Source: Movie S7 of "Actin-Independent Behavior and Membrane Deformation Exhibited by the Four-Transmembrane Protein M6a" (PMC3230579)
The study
The authors over-express M6a, a membrane protein abundant in the nervous system, in cultured cells and examine cell shape, membrane behaviour and the movement of M6a molecules. One tool is mAb 1B4, a monoclonal antibody that binds the extracellular side of M6a on live cells.

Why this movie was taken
To follow M6a and membrane signalling together in a live COS cell when mAb 1B4 (10 µg/ml in the methods) is added to the medium. The cell is co-transfected with RFP-M6a and GFP-PH, a GFP-tagged pleckstrin homology domain that binds the lipid PIP3 and is used to visualise membrane ruffling. Wide-field fluorescence. Layout as seen in the frames: left, colour merge (RFP-M6a red, GFP-PH green); middle, GFP-PH in grey; right, apparently RFP-M6a in grey. The caption instead gives RFP-M6a left and merge right. The label “mAb 1B4” (upper left in the frames) marks when antibody is present. Frame interval and scale are not stated for the movie.

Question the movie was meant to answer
Does adding mAb 1B4 change the M6a and GFP-PH signals or the cell membrane, and if so how and where?

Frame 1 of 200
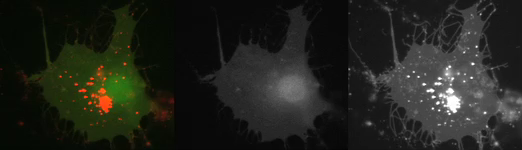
This is a flattened COS cell, a fibroblast-like line, made to over-express M6a, a neuronal protein that crosses the membrane four times. RFP-M6a should be made in the ER, pass through the Golgi to the plasma membrane, and be recycled or degraded through endosomes and lysosomes. GFP-PH reports PIP3, the lipid PI3-kinase makes at the inner face of the membrane: it should stay largely cytosolic when PIP3 is low and concentrate where PIP3 rises or membrane folds into ruffles. The antibody mAb 1B4 binds M6a from outside and, being bivalent, could cross-link it. The test is whether this rearranges M6a, PIP3 or the cell edge.

The cell appears to be at baseline, with no antibody label yet. M6a coats the surface and picks out many thin, sometimes branched filopodia or retraction fibres, which GFP-PH shows much more faintly, as expected if M6a is in the membrane and the probe mostly in the cytosol. A saturated cluster of M6a beside the nucleus and scattered puncta are probably Golgi, endosomes or lysosomes. GFP-PH is diffuse and brightest over the probable nuclear region, reflecting cell thickness or nuclear entry. It forms no bright rim, and the concave edges between attachment points show no obvious ruffles, so there is no sign of strong local PIP3 signalling.

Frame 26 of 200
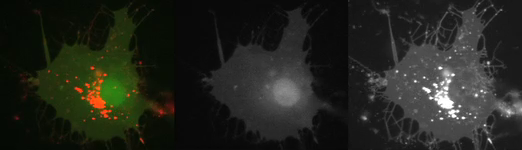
The cell is still at baseline, with no antibody label, and the main activity is traffic inside it. M6a-rich vesicles keep changing position, and the compact cluster beside the nucleus loosens into a longer, crescent-like group along the nuclear edge, with separate puncta below it. This constant rearrangement favours late endosomes or lysosomes gathered near the microtubule-organising centre, probably moved by dynein and kinesin, over a static Golgi stack, although no marker here identifies them.

The surface is also restless without antibody. On the side beyond the nucleus, M6a shows shifting, feathery lines, probably small folds or short protrusions of the membrane, and a branched filopodium there swings to a new angle. GFP-PH shows no matching enrichment, so these movements do not involve a detectable PIP3 rise. GFP-PH now outlines the nucleus more sharply, which favours nuclear entry of the probe, though a focus shift could contribute to the sharpening. The overall outline and attachment points hold, so any antibody effect must exceed this background motion.

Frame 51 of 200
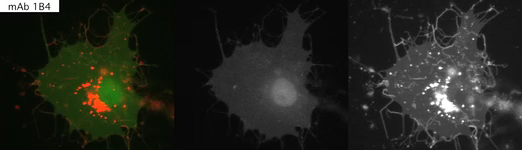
The antibody is now in the medium, and the surface pool of M6a is the first to change. Within two or three frames of the label appearing (frame 46), M6a brightens along filopodia and retraction fibres, which thicken and kink, and short M6a-rich lines spread across a cell body that had shown little such structure before. Diffuse M6a between them drops at the same time, after staying steady until then, so bivalent mAb 1B4 is probably cross-linking M6a and drawing it from flat membrane into thin protrusions and small folds. Some fibres at the lower margin were already merging and straightening before the label, so ordinary remodelling contributes there.

GFP-PH shows only faint fine streaks and specks over the cell body, with no bright rim, so strong PIP3-linked ruffling has not started. Its nuclear signal, steady until the label, falls from about 2.5 to 2.2 times the peripheral cytosol. That timing fits a response better than gradual bleaching, although a blurred body beside the nucleus sharpens too, so a change in cell height or focus could also produce it. The tapered process on the far side from the nucleus began thinning beforehand. M6a vesicles keep moving around a persistent juxtanuclear cluster, with no clear wave of uptake, and the cell outline shrinks only slightly.

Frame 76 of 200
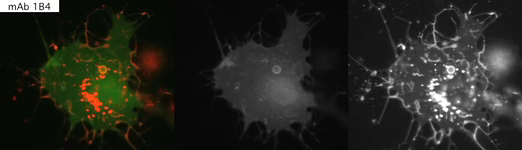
M6a on the surface keeps gathering into discrete structures. Filopodia and retraction fibres become thicker and beaded, some with swollen ends, and short worm-like M6a tracks now cover the cell body, fitting progressive cross-linking by the bivalent antibody. The lower margin draws in and leaves thick, M6a-rich loops; the spread area is now roughly a tenth below its starting value, so the edge has begun to retract between its attachments.

GFP-PH now gives its first clear edge response: from about frame 68 a patch brightens at the base of a long filopodium, with no equally strong M6a patch. This is probably a small ruffle, through local PIP3 or simply folded membrane.

A large vesicle near the nucleus sharpens into an M6a ring early in the interval. It was already there as a blurred spot, so a focus or height change may have revealed it; its formation was not seen. Over the last few frames GFP-PH then builds up on its rim while the M6a ring keeps a steady brightness, so the probe is probably being recruited to a membrane already in focus, as PIP3 rises on it. M6a-rich bodies line up against the ring from the side of the juxtanuclear cluster, which breaks into more separate vesicles.

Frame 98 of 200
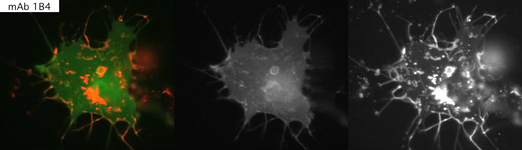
The cell is pulling its margin inward while M6a-coated membrane stays anchored behind it. Its spread area falls by about another tenth, and along the lower edge thick loops give way to straighter, branched fibres strung across concave arcs, as expected if the cell body contracts between persistent adhesions; many are therefore probably retraction fibres rather than new filopodia. The GFP-PH patch leaves the base of the filopodium, moves along the margin and ends at the tip of the narrowing lateral corner, so this signal travels along the edge.

M6a tracks on the cell body thicken, and GFP-PH now marks several more clearly, which favours membrane folds or tubules over flat M6a clusters, though sharper focus may help.

Inside, the scattered vesicles regroup into a compact juxtanuclear mass, reversing the earlier dispersal. Small M6a-rich bodies crowd around the large ring, which becomes lopsided, suggesting docking or fusion. GFP-PH on its rim rises to a peak early in the interval, holds, and weakens in the last few frames, while M6a stays strong: a transient PIP3 rise is likely. From about frame 90 a new GFP-PH focus appears beside the M6a mass and spreads outward into a broad, ragged patch by the end. The mass was just as bright earlier without it, so this is probably a newly activated membrane region rather than channel bleed-through.

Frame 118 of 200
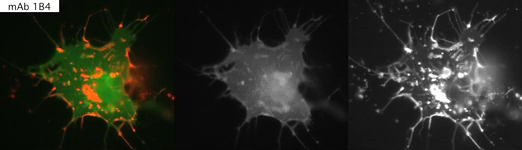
The cell's overall shrinkage levels off, and PIP3-linked activity now spreads over its central surface. The GFP-PH patch beside the juxtanuclear mass opens outward into a ragged arc early in the interval and fades, while M6a there stays intense. New patches then light up along the lower nuclear border, and late on another brightens at the upper nuclear border beside the large vesicle. A signal that starts at a point, expands and dies while others arise nearby suggests travelling ruffles. Circular dorsal ruffles spread as waves on fibroblasts [PMC4289068] and accumulate PIP3 in other cells [PMC9264614], but these frames cannot tell the upper from the lower cell surface.

The margin still reshapes locally. The lateral corner opens into gaps bridged by thin strands and loses its GFP-PH-bright tip, so that signal was transient. The margin beside the nucleus straightens into a thick, M6a-rich concave edge, while patchy M6a next to it becomes a mesh of branching ridges reaching over the nuclear region. These are probably folds of excess membrane, helped by cross-linking.

The large vesicle loses its distinct GFP-PH rim about midway but keeps its M6a ring. M6a therefore stays on the membrane as PIP3 probably declines; PIP3 probe also gathers only transiently around new macropinosomes in macrophages [PMC8355319]. M6a-rich bodies line up beside it without clear fusion.

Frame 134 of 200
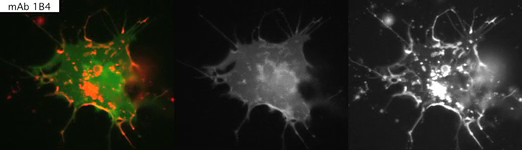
The lower margin keeps retracting while a GFP-PH-bright front travels over the cell centre. An M6a-rich fibre that divided the concave edge disappears early in the interval, and two bays merge into one smooth, thick arc that widens toward the lower corner. The fibre probably lost its attachment or merged with its neighbour, letting cortical tension round the edge. GFP-PH brightens along this arc and then nearer that corner, which could be PIP3 or membrane bunched by retraction. Total spread area changes little.

The patch at the upper nuclear border lengthens into a band that bends around the nucleus. One end swells beside the large M6a vesicle by about frame 128, then hollows out into a widening, broken ring with the vesicle in its darker centre. The M6a ring itself gains no clear GFP-PH rim, so the halo is best read as an expanding membrane ruffle, probably PIP3-rich, passing over or under the vesicle rather than renewed PIP3 on it. M6a shows no matching band, so this front moves through the membrane without carrying the clustered M6a with it. Small M6a bodies gather beneath the vesicle without visible fusion.

The M6a mesh over the nucleus thins to a few curved ridges, so these folds are dynamic.

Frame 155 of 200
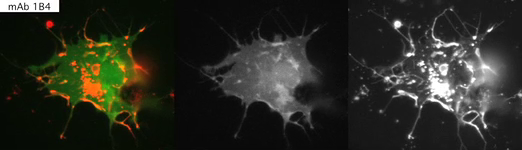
The GFP-PH front now travels from the nuclear region to the upper margin, and the cell protrudes where it arrives. After the halo around the large vesicle breaks up, its leading part crosses about one nuclear diameter, reaches the M6a-lined margin near frames 146-150 and lies along it as a bright bar; a small GFP-PH-positive flap with little M6a pushes out beyond that bar within the next few frames. This order suggests a PIP3-linked ruffle that probably brings actin assembly to the edge and starts the protrusion, though no actin marker shows it. The M6a ring persists without GFP-PH, so the halo was a passing membrane structure. A second GFP-PH patch appears below the nucleus from about frame 146 and grows toward the lower corner; a bright remnant also stays at the upper border of the nucleus.

At the lower corner, a small gap between the cell body and its M6a-rich fibres steadily widens into a closed loop with a cross-strand. Cytoplasm probably withdraws between persistent adhesions, leaving membrane strands behind. GFP-PH outlines the loop too, so thin cytoplasm or folded membrane remains in it. Overall spread area hardly changes, so local withdrawal and protrusion now balance.

A beaded M6a ridge persists along the nuclear edge, more stable than the earlier mesh. The juxtanuclear vesicles reshuffle but stay clustered.

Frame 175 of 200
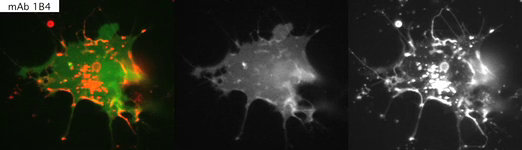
The cell now re-spreads at several edges, so its contraction was not a one-way collapse. The flap on the upper margin grows steadily into a broad, lobed sheet approaching two-thirds of the nucleus in area. It holds almost as much GFP-PH as the flat cell body but only about a fifth of its diffuse M6a, so it is truly poor in M6a and not merely thin; M6a stays in thick ridges at its base. Antibody-linked M6a is probably held back there while new membrane advances. The sheet has no bright GFP-PH rim, so it looks like a lamellipodium or flattened bleb rather than a strongly PIP3-enriched ruffle.

The GFP-PH patch below the nucleus spreads into the lower corner by about frame 165 and folds up there. The loop closes as its cross-strand swings toward the cell body and the strands merge, but another gap opens on the other side of that strand, so the corner rearranges its holes instead of simply filling them. At the lateral corner, GFP-PH-filled cytoplasm does re-enter the strand network, reducing the gaps to small holes. Late on, a strong GFP-PH patch brightens on the flank between the nuclear M6a ridge and the cell edge, probably another ruffle.

M6a stays on the large ring and loosens into more separate bodies in the juxtanuclear mass. A GFP-PH spot to one side of that mass brightens over the last several frames, together with an M6a-rich body; this may be a ruffle or endocytic cup, but its uptake is not shown.

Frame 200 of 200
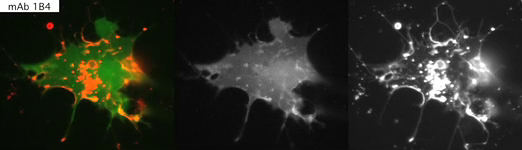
The cell ends in continuing remodelling, with M6a gathered into lasting ridges and knots while GFP-PH-rich patches come and go. Beside the nucleus, the flank GFP-PH patch peaks near frame 180, breaks into streaks and fades; the M6a ridge there shortens and bunches into bright nodes, so M6a clustering outlasts any PIP3 rise or ruffle.

The upper sheet first reaches sideways, then thins and notches midway, then refills as a rounded lobe still nearly free of M6a. This cycling fits an unstable lamellipodium or bleb. The GFP-PH spot beside the vesicle mass stays bright for the first half and fades to its earlier level over the last ten frames, while the M6a-rich body there remains; that fits a transient ruffle, cup or PIP3 rise on an endosome.

At the lower corner, a rounded gap widens and M6a compacts into a thick fold beside it, so re-spreading was only local. The large ring persists among crowded vesicles, without clear fusion or a GFP-PH rim.

Overall, M6a clustering and edge remodelling follow antibody addition, whereas PIP3-linked signals stay brief and local. Cross-linking probably contributes, but one cell without a control antibody cannot prove it.

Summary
M6a, a transmembrane protein, cycles between the surface and internal vesicles, while GFP-PH reports PIP3 or locally thicker, folded membrane. Before antibody (to frame 45), the COS cell is spread and steady in area. M6a coats its body and thin protrusions, vesicles shuffle beside the nucleus, and GFP-PH is diffuse with a strong nuclear signal and no edge ruffles.

The antibody label appears at frame 46. Within two or three frames M6a brightens along protrusions and forms lines on the cell body, which become beaded fibres and worm-like tracks by frame 76, probably because the bivalent antibody cross-links it. Diffuse M6a between them, flat for 45 frames, falls by about a third by frames 86–98; so abrupt a start points to redistribution more than bleaching. The spread area shrinks by about a fifth between frames 46 and 105 as the margin draws in between persistent attachments, leaving M6a-rich retraction fibres; it then levels off, although single edges keep reshaping.

GFP-PH then becomes active in moving patches: at an edge (from 68), on a large M6a vesicle (peak near 80–95), and from about frame 90 as patches and bands that expand, travel and fade over the cell centre. One front reaches the upper margin near frames 146–150, and an M6a-poor sheet grows out there from 151 to 200. M6a ridges persist throughout.

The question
The movie answers this partly. After antibody addition, M6a redistributes into thick fibres, tracks and ridges, on protrusions and the cell body together (frames 48–60, strengthening to about 98), and stays there to frame 200. The membrane changes too: the cell contracts (46–105), then protrudes and withdraws locally (151–200). GFP-PH responds later and more briefly, in patches that move, without a sustained bright border.

The sharp onset after a quiet baseline makes an antibody effect likely, and in companion movie S4 trembling M6a tubules collapse into straight, knotted strands within about a minute of antibody. The link here is still temporal. Some fibres and one process were already changing beforehand, and fluid exchange, a focus shift or light damage could contribute. There is no control antibody, and GFP-PH patches may be folded membrane rather than PIP3. A COS cell with GFP-PH alone (movie S6) ruffles brightly at its edges throughout, unlike this cell before antibody; M6a may suppress ruffling and the antibody partly release it, but that is a guess from one cell each.

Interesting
The GFP-PH front crosses about one nuclear diameter from the nuclear border to the upper margin (frames 126–150), and the sheet emerges where it arrives, with almost as much GFP-PH as the flat cell body but only about a fifth of its diffuse M6a. The front behaves like a travelling ruffle, as circular dorsal ruffles do on fibroblasts [PMC4289068], and cross-linked M6a may be held back at the sheet's base. I am confident of the order and of the M6a difference, unsure of the causes. Imaging F-actin with a neutral membrane marker, a PI3-kinase inhibitor and monovalent Fab would test this.

A large M6a ring gains a GFP-PH rim around frames 70–80 and loses it by about 110, while M6a stays. It was a blurred spot from the start, so its formation was not seen; it may be a macropinosome or endosome with a transient PIP3 rise. The later halo was a passing front. In movie S11, antibody is followed by enlarged endosomes in M6a-expressing HEK cells, but only after about 40 minutes. Fluid dextran, Rab5 and Rab7 markers with confocal sections would help.

Nuclear GFP-PH holds at about 2.5 times the peripheral cytosol until the label, then falls to 2.2 by frame 51 and 1.7 by frame 76. Probe may leave the nucleus, or cell height or focus may change. Confidence is high for the timing, low for the cause. Confocal nuclear-to-cytoplasmic ratios, with free GFP and a PIP3-blind PH mutant, would separate these.

